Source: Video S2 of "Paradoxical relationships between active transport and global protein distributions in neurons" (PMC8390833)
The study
The authors film a fluorescently tagged ion channel subunit, Kv4.2, in living cultured rat hippocampal neurons, and compare its active transport and its overall distribution in axons and dendrites.

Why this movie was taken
It is one of the live recordings used to follow mobile spots (puncta) of Kv4.2. Wild-type rat neurons, 9-13 days in culture, were transfected with mouse Kv4.2 fused to the green fluorescent protein SGFP2; the signal is shown here in orange false colour, brighter where there is more tagged channel. Single panel, confocal microscope, 63x objective, 37°C. In these recordings neurites were bleached at intervals so that moving puncta stand out; whether and where bleaching was done in this clip is not stated. This neuron was stained after imaging for ankyrin-G, to confirm the axon initial segment; that stain is not in the movie. Neurites are not labelled in the frames. One frame every 5 s; the printed clock runs from 0 to 495 s. No scale bar.

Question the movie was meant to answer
Do Kv4.2 puncta move along the neurites, and do the number and manner of movements differ between neurites?

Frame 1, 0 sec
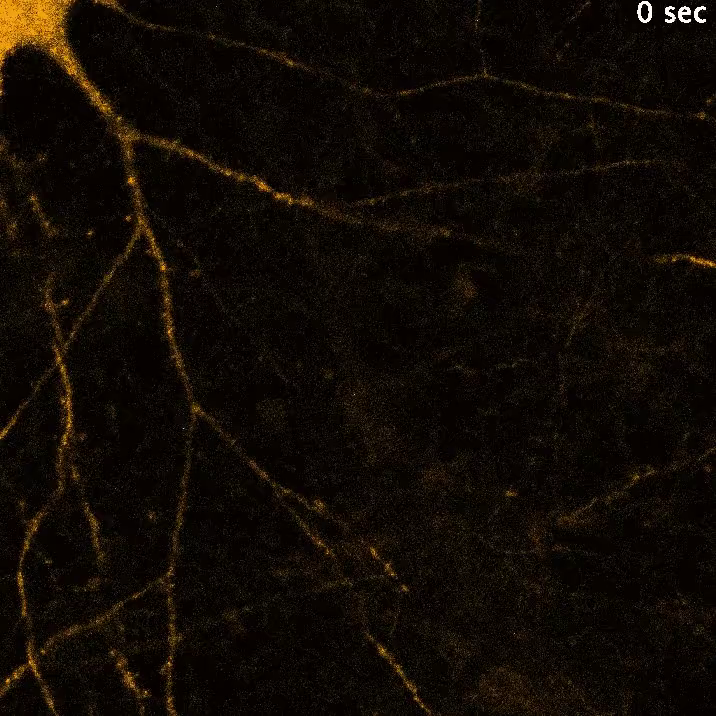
This hippocampal neuron is expressing tagged Kv4.2, the pore-forming subunit of an A-type potassium channel that, in other work, limits dendritic excitability and back-propagating action potentials. Neurons make most such channels in the soma and ship them out in vesicles, which kinesin and dynein motors pull along microtubules. Axonal microtubules point plus-end outward, whereas dendritic ones are of mixed polarity, so carriers may behave differently in the two compartments. The movie asks whether Kv4.2 puncta travel, and whether number and manner of movement differ between neurites.

At the start, the channel pool is greatest in the soma, the brightest structure, and extends through a thick process that tapers and forks repeatedly, as a dendrite does. A thinner, fainter process leaves the soma separately, runs far with little taper and meets a fine side branch almost at a right angle; it is possibly the axon, but shape alone cannot establish this.

Kv4.2 forms a continuous signal along the dendrite-like branches, probably surface and internal membrane together, with brighter puncta on top. These could be carriers, stationary endosomes or channel clusters; a single frame cannot say which move. Faint gaps in the neurites may reflect bleaching or focus rather than missing channel.

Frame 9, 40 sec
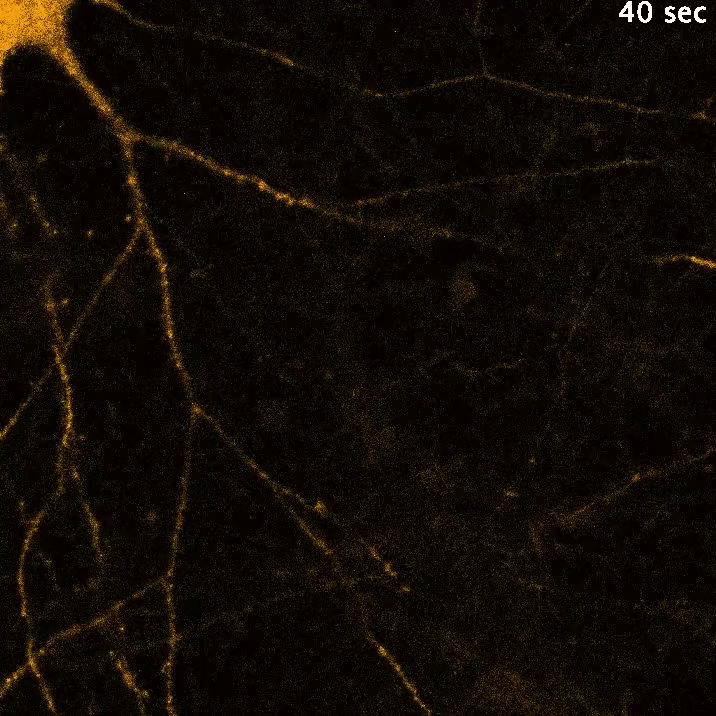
The neuron is already moving Kv4.2 along the thin process, probably its axon: over these 40 s a small punctum advances toward the soma by three to four times the width of the process, closing on the brighter stretch that lies partway between soma and bend. It advances a little in nearly every frame, so this is directed cargo rather than flicker. If the process is an axon, with microtubule plus ends pointing outward, movement toward the soma is probably dynein-driven. The average pace is modest, because motors in other work commonly pull vesicles at about 1 µm/s, so carrier pauses or opposing motors may be slowing it.

The dendrite-like branches behave differently. The clusters on the thick branch and the spots beside the first branch points hold their positions, as expected of anchored channel clusters or parked endosomes; those just off the shaft could be in spines or short protrusions. One moving punctum is too little to rank the neurites, and the larger standing pool in the dendrites could hide dim carriers.

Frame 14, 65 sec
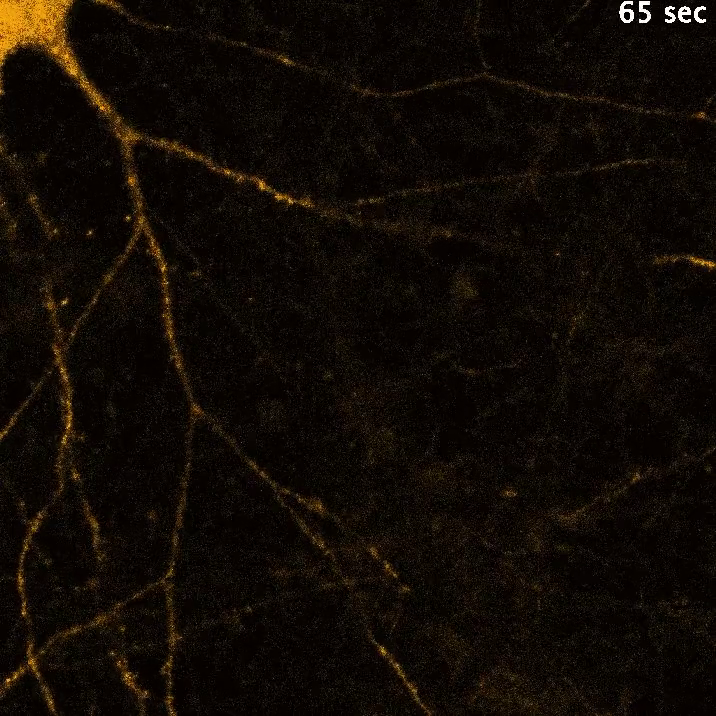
The moving Kv4.2 punctum in the thin, possibly axonal process continues toward the soma and reaches the brighter stretch, where its signal joins the channel already there. From here it cannot be separated from that resident patch, so it may have stopped among parked carriers or be passing through them.

The dendrite-like branches still show no trackable transport over these 25 s. The clusters partway along the thick branch and the spots just off the shafts near the branch points stay where they were, and their persistence for over a minute fits anchored channel clusters or long-paused endosomes.

The interrupted distal branches do not visibly refill with channel. If those gaps were bleached before the clip, this would fit a mostly immobile or slowly diffusing pool, but neurites leaving the focal plane would look the same.

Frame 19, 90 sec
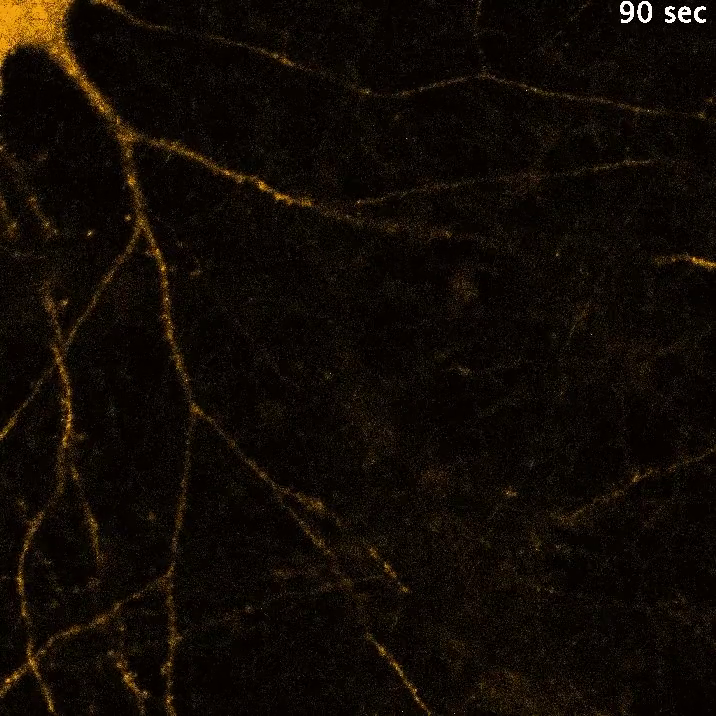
A Kv4.2 punctum now emerges on the soma side of the brighter stretch in the thin, possibly axonal process, about two process widths nearer the soma by 90 s. It is probably the carrier that entered the stretch from the other side, though the resident patch hid the crossing and another carrier could have left in its place. The patch itself stays behind, so moving and parked channel share the same short piece of neurite.

The dendrite-like branches again keep their pattern. The clusters on the thick branch and the spots beside the first forks have held their places for 90 s, so whatever holds them outlasts a brief motor pause. Scaffold-bound membrane channels or anchored endosomes remain the likeliest explanations; the tag cannot separate surface from internal channel. The distal gaps have not clearly refilled. Traffic has so far been resolved only in the thin process.

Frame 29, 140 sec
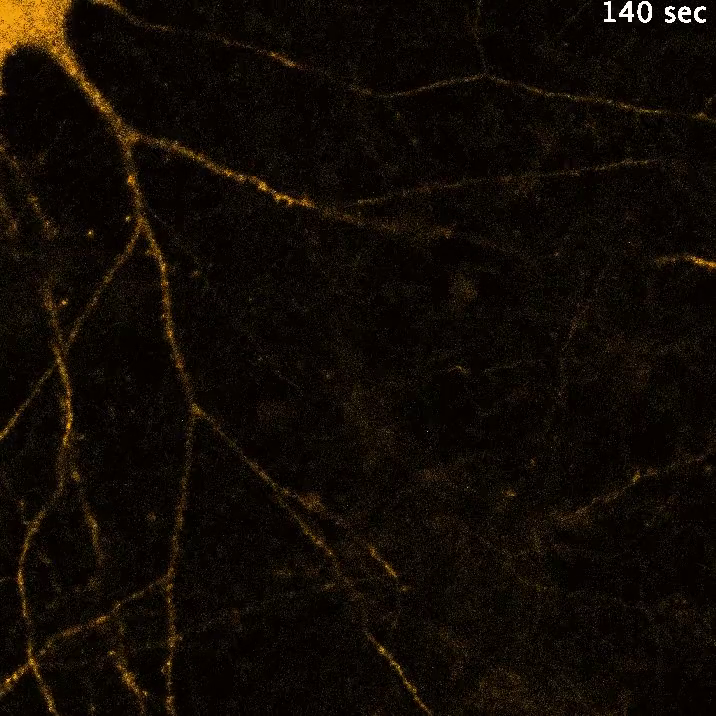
The carrier in the thin, possibly axonal process takes one more short step toward the soma by about 100 s and then parks, holding its site for the rest of the interval. A second punctum becomes distinct close to where the fine side branch leaves, and creeps about one process width the other way, away from the soma. Both directions of movement in one neurite suggest that Kv4.2 carriers there can use opposing motors, probably kinesin outward and dynein inward, and that each run is short.

The dendrite-like branches show no such displacement. The clusters on the thick branch and the spots beside the first fork keep their positions to 140 s, so most visible dendritic puncta are probably a resident pool of anchored membrane clusters or parked endosomes.

A very thin neurite running away from the first fork lies near the detection limit and shows up unevenly between frames, so its clearer appearance is better detection rather than growth.

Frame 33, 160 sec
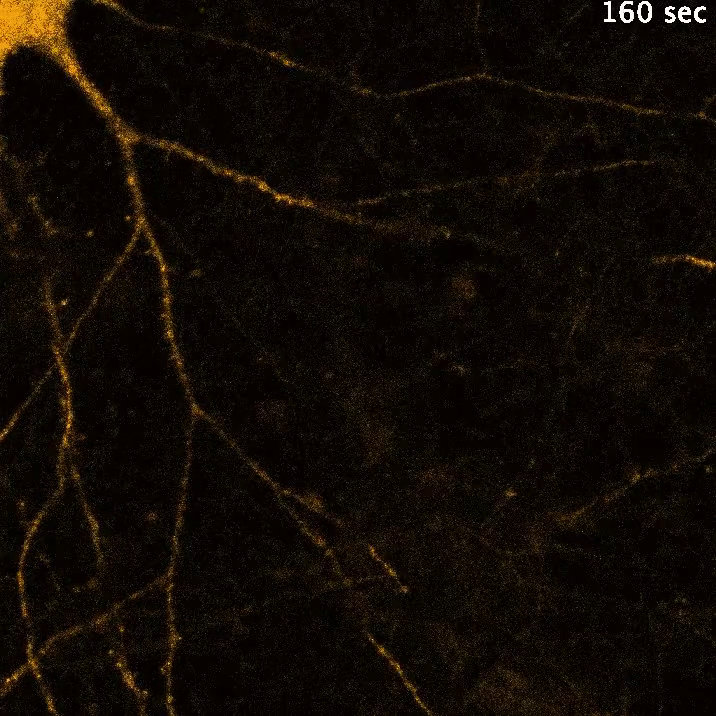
The parked carrier between soma and bend in the thin, possibly axonal process stays at its site for these 20 s, so a pause of about a minute is part of its behaviour. The punctum that had been creeping outward near the side branch shifts only slightly. A carrier therefore moves in brief bouts separated by long waits, which explains why a few widely spaced frames can miss the traffic.

In the dendrite-like branches, the thick-branch clusters and the spots beside the first fork have now stayed put for 160 s, which further supports a resident pool. Small bright points on the shaft between the first and second forks change in prominence without lining up into a path, so they are probably small resident clusters plus noise, though brief hops hidden in that pool remain possible. The distal gaps remain unfilled.

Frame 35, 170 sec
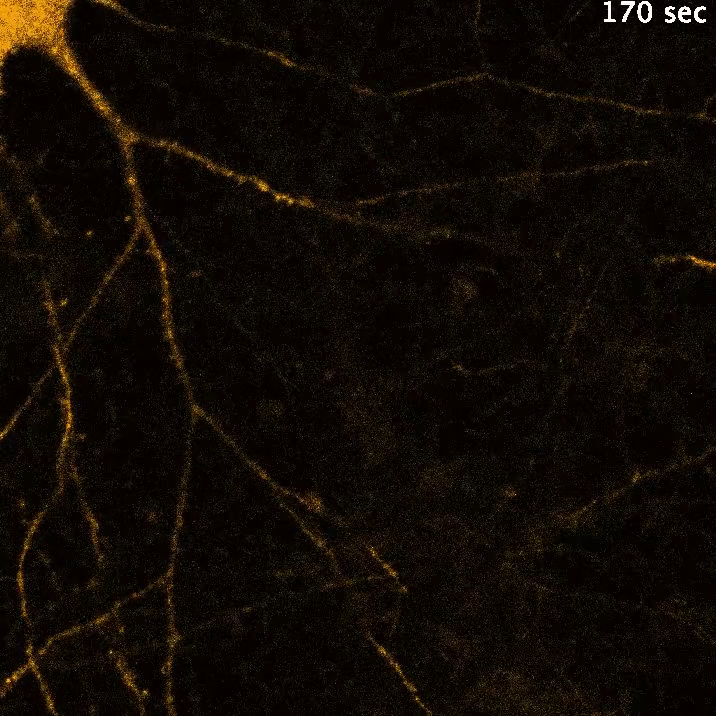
Little travels in these 10 s. In the thin, possibly axonal process, the carrier between soma and bend and the punctum near the side branch both remain almost where they were, in keeping with long pauses. On the faint neurite that crosses the distal arbor, a dim punctum becomes visible and seems to shift toward the bright segment it meets; its signal is near the detection limit, so the following frames must test it.

On the dendrite-like shaft, just beyond the origin of the thick branch, a bright punctum holds its place. It has been at this site with the same strength since the recording began, so it is an anchored cluster or long-parked endosome rather than newly arrived cargo. The thick-branch clusters also stay put.

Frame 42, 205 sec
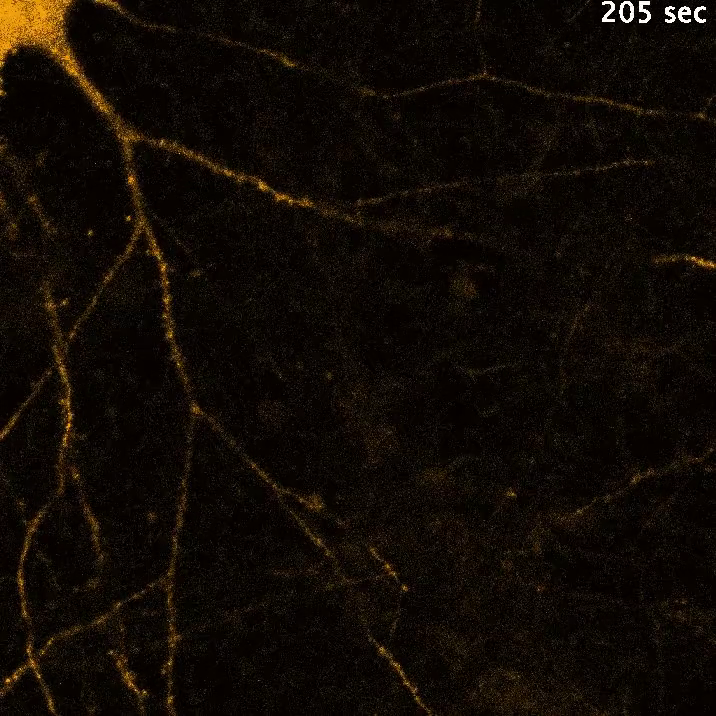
Kv4.2 puncta now shift in three thin neurites while the dendrite-like branches stay fixed. In the thin, possibly axonal process, the carrier between soma and bend creeps about one process width toward the soma, and another beyond the bend moves about two widths the same way. On the faint neurite crossing the distal arbor, the dim punctum advances and stops beside the bright segment. On an isolated curved thread in the distal field, a brighter punctum leaves the place where it had rested and travels along the thread. Each makes a limited excursion, more like brief motor-driven bouts than one sustained run.

On the dendrite-like shaft, the punctum beyond the origin of the thick branch and the spot at the second fork keep their sites, and the two spots beside the first fork have held for over three minutes, as expected of channel retained in a spine, a protrusion or a fixed endosome. Several points further down the shaft recur at fixed places, so they are small resident clusters rather than noise alone.

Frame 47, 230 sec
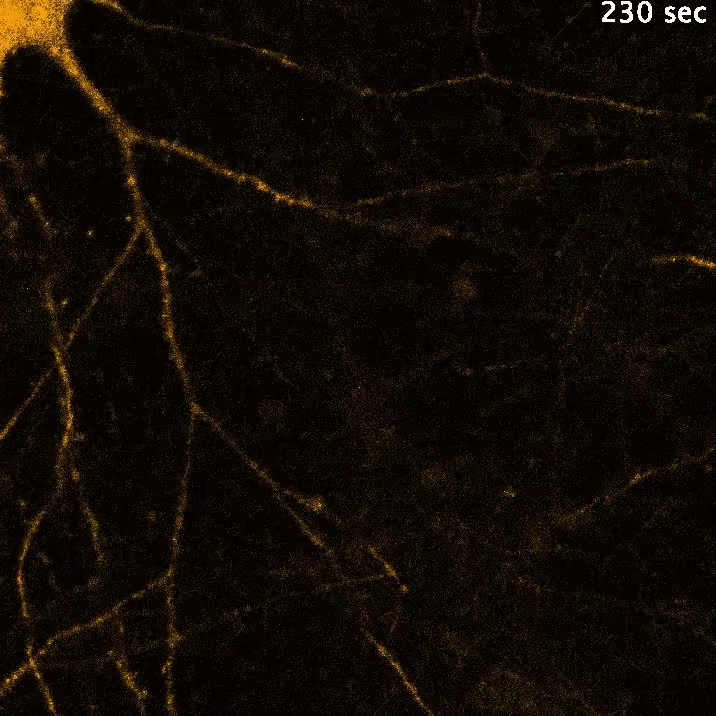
The carrier in the thin, possibly axonal process waits at its new site for these 25 s, and the one beyond the bend also holds. On the isolated distal thread, the bright punctum turns round and goes back part of the way it came, then pauses again. A reversal on the same neurite fits a carrier with opposing motors, or one meeting microtubules of different orientation; the thread could belong to another part of this axon, but its origin is not visible.

The dendrite-like branches keep their pattern. The spot at the second fork and the punctum on the shaft just beyond the origin of the thick branch have been at the same sites since the start, and the two spots beside the first fork have held for nearly four minutes. Small points along the shaft between the forks vary in brightness without advancing, so they give no evidence of motor-driven runs.

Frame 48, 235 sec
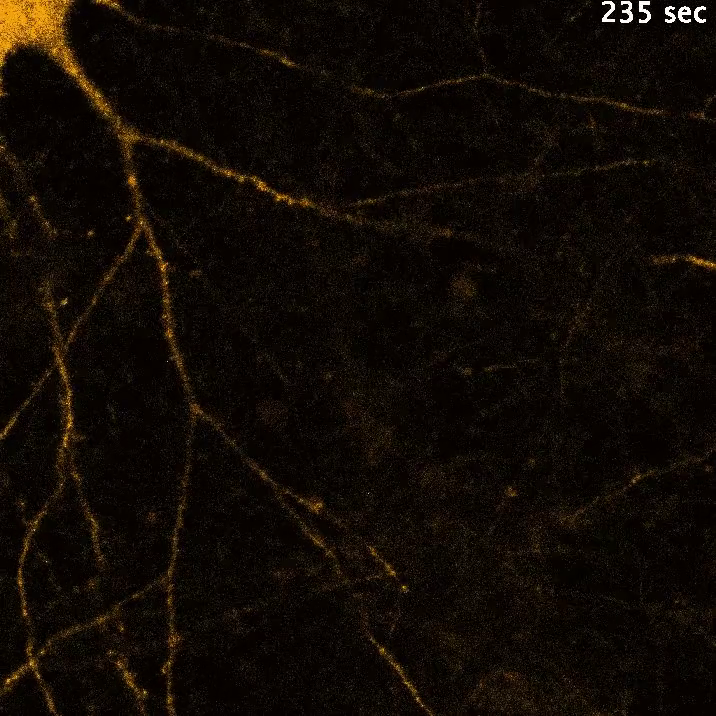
The neuron's resolvable Kv4.2 puncta stay in place over these 5 s. The two carriers followed in the thin, possibly axonal process are both paused, as is the punctum on the isolated distal thread, which again shows that these cargoes spend most of their time waiting between bouts.

The dendrite-like branches are also unchanged: the channel-rich swelling on the short side branch beyond the second fork, the spot at that fork and the spots beside the first fork keep their sites. Slight dimming of small spots is within frame-to-frame noise. A single interval could miss a fast or dim carrier, so it adds little to the comparison between neurites.

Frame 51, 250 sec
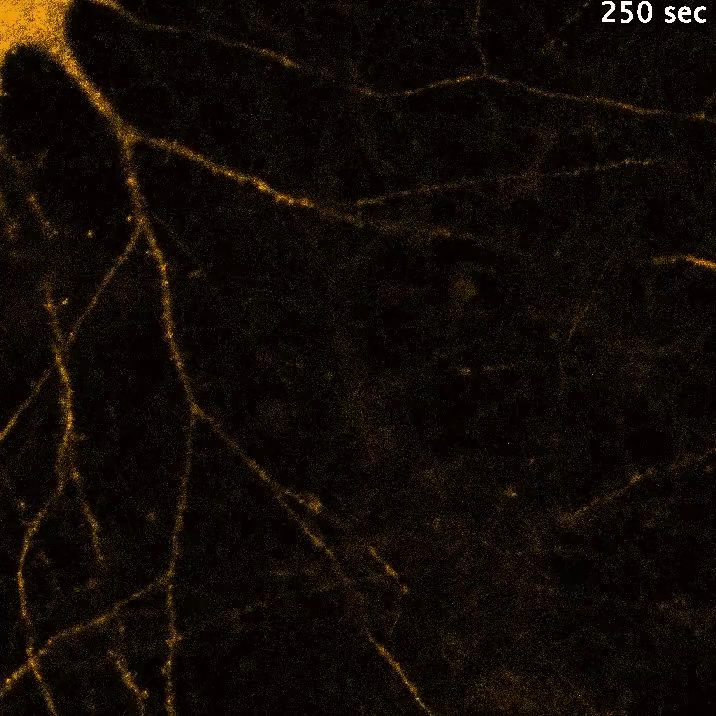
The carrier beyond the bend in the thin, possibly axonal process makes a sudden hop toward the soma: between two successive frames, 5 s apart, it clears about two and a half process widths, then stops. It had waited in one place for the previous 45 s. This stop-and-go motion is what a motor-driven vesicle would show if it is often held or stalled, and the true speed during the hop may be higher than the sampling can show. The carrier nearer the soma remains parked.

In the distal arbor, the channel-rich swelling on the short side branch and the spot ending the bright segment beyond it vary in brightness but stay put, as do the dendrite-like branches generally. Anchored clusters or parked endosomes remain the likeliest reading there. The distal gaps show no progressive refilling.

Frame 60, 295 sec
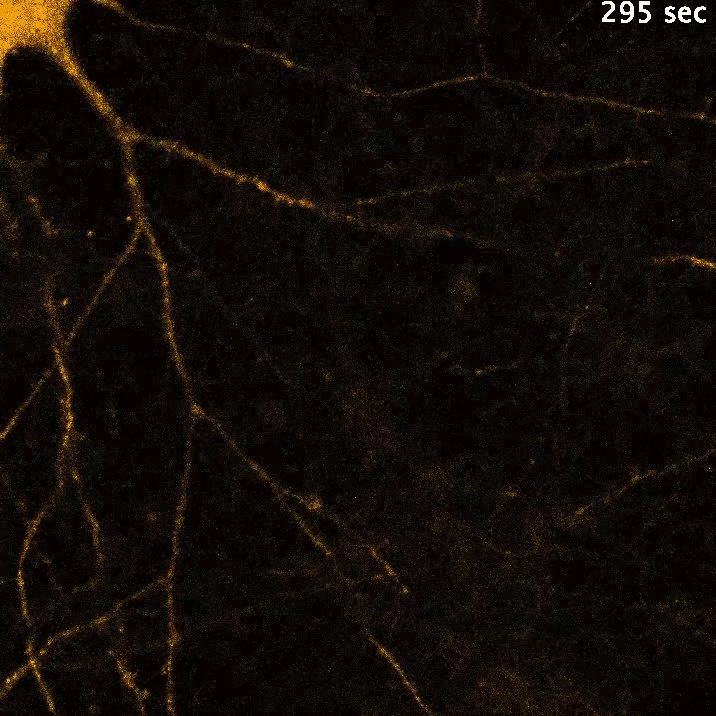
The carrier between soma and bend in the thin, possibly axonal process leaves its resting place soon after 250 s, moves about three process widths toward the soma within 15 s, and parks again. The old site dims as the new one brightens, which identifies a displaced punctum rather than a focus change. On the isolated distal thread, the punctum also sets off again and advances about two widths along it. Movement has so far been clear only in thin neurites, with inward steps more prominent than outward ones in the possible axon.

In the dendrite-like branches, the two spots beside the first fork have kept their sites for almost five minutes and the thick-branch clusters also stay put. The very thin neurite leaving the first fork can be traced far from the dendrites as a faint broken line with no advancing tip, so it is an existing process holding little tagged channel; its origin is unclear.

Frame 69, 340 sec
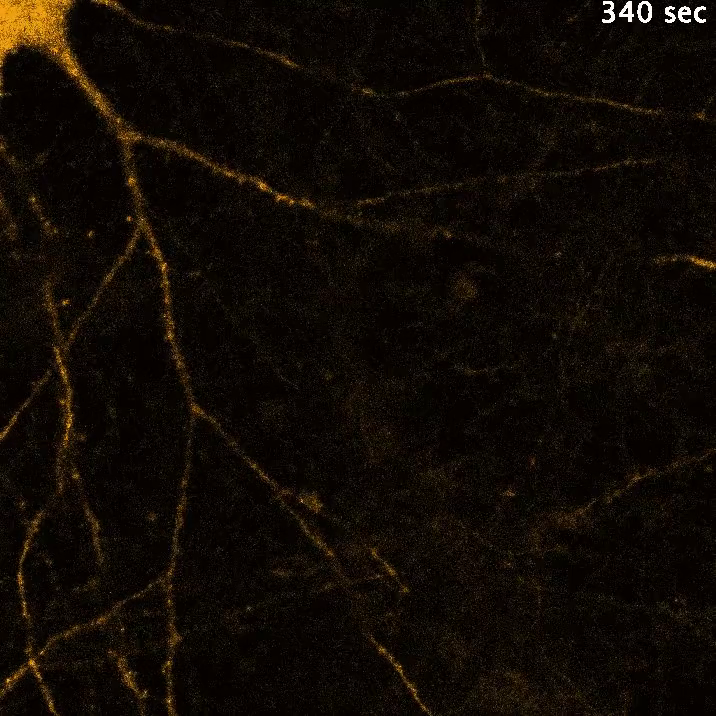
Two Kv4.2 carriers move toward the soma in the thin, possibly axonal process. The one between soma and bend makes two further short shifts, ending about three process widths nearer the soma, while another beyond the side branch covers a similar distance by about 320 s and then rests. Inward steps by separate puncta suggest that dynein-driven return traffic is well represented here, if this is indeed an axon. On the isolated distal thread, the bright punctum drifts back a little and dims but remains on the thread.

The dendrite-like branches show no comparable displacement. The punctum on the shaft beyond the origin of the thick branch and the spots beside the first fork have held for over five and a half minutes, again as expected of anchored clusters or long-parked endosomes. The swelling beyond the second fork looks more diffuse, but no punctum leaves it and the nearby gap does not refill.

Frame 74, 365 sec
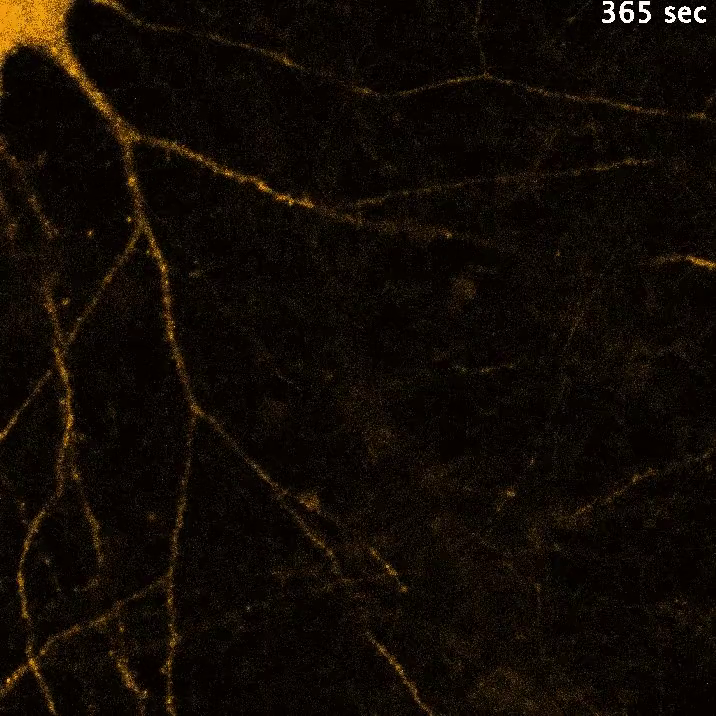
The carrier in the thin, possibly axonal process makes its largest single hop: after waiting until about 355 s it crosses more than three process widths toward the soma within one 5 s interval, then parks. Taken with its earlier steps, it has probably travelled about as far as the bend lies from the side branch, almost all of it inward and most of the elapsed time spent waiting. Such saltatory inward motion fits intermittent motor traction, probably by dynein, better than diffusion. The punctum on the isolated distal thread also advances again.

The dendrite-like branches stay as they were. The two spots beside the first fork have held for just over six minutes, and the shaft punctum above them and the thick-branch clusters also stay put. The parent branch beyond the second fork still breaks off at its gap, with no refilling.

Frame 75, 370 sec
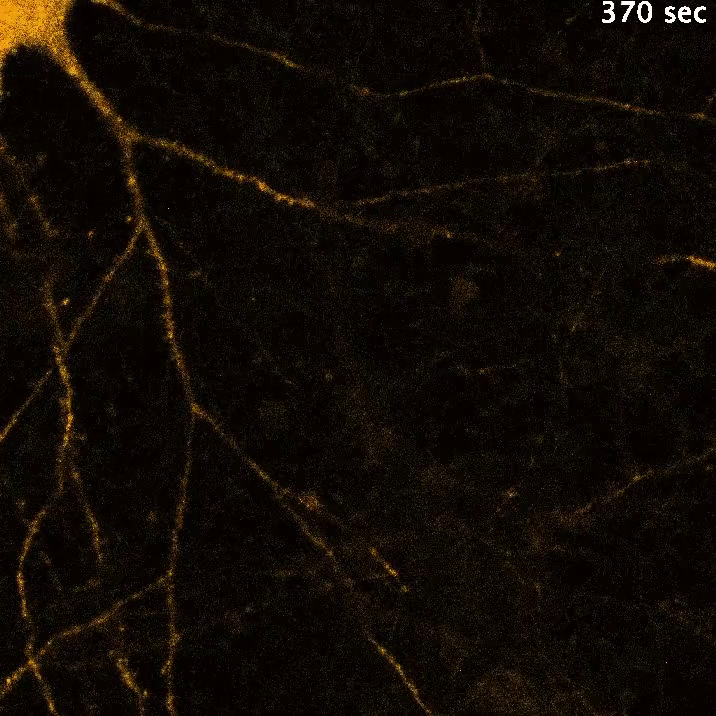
The carrier that has just hopped inward along the thin, possibly axonal process stays at its new site over these 5 s, and the punctum on the isolated distal thread is also at rest. Neither moves further, as expected if hops are brief and pauses long.

The dendrite-like branches remain unchanged. The small spot beside the left-hand branch varies in brightness from frame to frame at a fixed place, so it is best read as a channel cluster or parked endosome, perhaps in a spine or short protrusion. The two spots beside the first fork, the punctum on the shaft above them and the thick-branch clusters also stay put. One interval could still miss a fast or dim carrier.

